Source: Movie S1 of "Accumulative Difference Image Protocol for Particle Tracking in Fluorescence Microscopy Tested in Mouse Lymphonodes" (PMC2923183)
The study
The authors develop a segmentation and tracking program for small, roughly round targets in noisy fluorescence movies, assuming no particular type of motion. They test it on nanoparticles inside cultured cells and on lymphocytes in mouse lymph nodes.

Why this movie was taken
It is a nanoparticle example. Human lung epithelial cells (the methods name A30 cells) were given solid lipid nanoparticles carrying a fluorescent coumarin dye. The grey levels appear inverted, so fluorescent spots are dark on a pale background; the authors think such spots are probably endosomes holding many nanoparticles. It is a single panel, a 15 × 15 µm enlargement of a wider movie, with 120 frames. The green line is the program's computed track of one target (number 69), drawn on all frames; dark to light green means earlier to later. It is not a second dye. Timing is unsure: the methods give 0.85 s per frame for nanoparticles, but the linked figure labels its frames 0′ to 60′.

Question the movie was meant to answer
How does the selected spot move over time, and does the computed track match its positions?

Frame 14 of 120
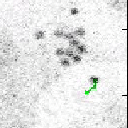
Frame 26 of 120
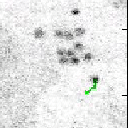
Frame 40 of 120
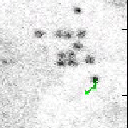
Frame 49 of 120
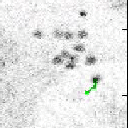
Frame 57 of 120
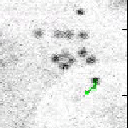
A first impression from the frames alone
Endosomes approach to about one diameter, then roll and pivot around each other without merging. Seen: neighbours repeatedly close to about 0.9-1.0 µm between centres, stay there while changing direction relative to each other, and later separate, with all bodies still distinct. Bodies at different depths should sometimes overlap in projection, yet close overlap is rare. Known: late endocytic organelles can tether, kiss or fuse. Inference: these are lasting, mobile surface contacts in a thin layer, possibly tethers that permit sliding, without visible fusion. Particle-filled lumens might resist fusion, but that is a guess.

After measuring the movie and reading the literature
Particle-loaded bodies touch, roll and part without merging
In one cluster of twelve glowing bodies in or beside a lung cell given lipid nanoparticles, no two of the 66 possible pairs ever overlap or merge in 453 frames; bodies meet at a fixed spacing, often roll around each other and part, as crowded solid bodies in a thin layer would, perhaps with a slight stickiness whose cause was not tested.

What cannot be tested comes first. The movies carry no organelle marker, one plane and one dye, so neither identity, tethers nor exchange of contents can be judged. The claim covers one cluster of twelve bodies.

Movie S1 is the opening 120 frames of this cluster in Movie S4, so I followed all twelve bodies for 453 frames. The observation holds. None of 66 pairs ever comes closer than 4.2 pixels, whereas tracks shuffled in time predict about 519 pair-frames below 4 pixels; 34 pairs come within 7 pixels. The fit can see overlap: it followed simulated crossings to about 2-3 pixels. All twelve bodies stay distinct with steady brightness.

Rolling is common but not universal. Of 27 long contacts, 14 turn by at least 60 degrees, 17 are followed by clear separation, and 8 do both. Within Movie S1, pair 6-10 turns through 170 degrees in frames 17-87.

Five bodies in Movie S5 also exclude each other, with none of 1,000 pair-frames below 10 pixels against 105 expected, although this may be the same cell. Against a general rule, a pair in the lower right of S4 overlaps in 23 of 82 frames.

Crowded solid bodies in a thin layer explain the exclusion and free sliding. They do not quite explain how long contacts last. With motion matched in each third of the movie, non-sticky discs give shorter contacts in three of three thirds and fewer contacts in two of three; a smaller disc size weakens this. Weak attraction fits better, except that it gives rather many contacts in the first third. Strong adhesion is excluded. My first, less well matched simulations had suggested that no stickiness was needed. A slight cohesion is therefore somewhat more likely than not, but shared surroundings could imitate it, and the measured pushing between neighbours is weaker than in every simulation.

The reader's 0.9-1.0 um depends on direction because S1 is stretched, and the paper's field sizes conflict. Lipid droplets or dye-stained aggregates remain possible.

The paper says only that spots cluster and may interact with other particles; the figures and supplements opened measure no contact. Lysosomes that tether and part without fusing are already described in PMC9437119. What is left is a measured, modest new case of a known kind.

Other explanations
1. Plain hard discs, no stickiness: 40%. For: exclusion and sliding match; the first third agrees in contact number; a smaller core narrows the gap. Against: dwell too short in 3 of 3 thirds at core 5.75 px and 2 of 3 at 5.5 px.
2. Specific tethers that allow sliding (the reader's reading): 25%, untested. For: the dwell excess; gain 0.60 in following a receding neighbour against 0.42-0.52 for hard discs. Against: those gain ranges overlap (one upper limit 0.64), the push gain of 0.58 is below all simulations (0.76-0.78), and neither tethers nor their loss can be seen. Strong adhesion is excluded: 13-14 contacts per frame, dwell 290-400 frames.
3. Shared surroundings (local drag, filament, compartment wall) that prolong contact: open; would mimic weak attraction. Shared drift is unlikely (cross-axis correlation -0.12).
4. Bodies at different depths plus blob merging: below 2% for this cluster; depth differences may explain the overlapping pair in the lower-right group.
5. Not endosomes but lipid droplets, dye-stained aggregates or particles outside cytoplasm: open, about 40%. The dye resembles coumarin 6, which leaks into lipid; the cluster lies in a dim area at the cytoplasm's edge.

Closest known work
Nearest: PMC9437119 (passages read): in live HeLa cells, LAMP1 lysosomes tether for about 62 s and mostly untether rather than fuse. Same: bodies meet, stay together, part unfused. Differs: organelle marker, EM of contacts under 30 nm, genetics. Left as new here: the measured complete exclusion and rolling in one unmarked cluster, a description and not a mechanism.
PMC8186482 (passages read): EM of filamentous tethers between late endocytic organelles; no such dynamics in what I read.
PMC8399891 (passages read): coumarin 6 leaks from nanoparticles; identity only.
PMC3237475 (abstract opening only): FSP27 clusters lipid droplets, which then fuse. PMC11498936 (abstract opening only): late endosome fusion modes.

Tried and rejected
Blob-merging bias: rejected by simulated crossings and a real overlapping pair. Independent motion: rejected by time-shifted tracks. Overlap-free resampling gives the exclusion but only 4.5-4.9 contact pairs per frame against 7.1. Early hard-disc runs were imperfectly matched in motion; they led me to call stickiness unneeded, and the better-matched runs reversed that lean to a modest excess. Strong adhesion: rejected. Repeated frames: none. Absolute size: unresolved.

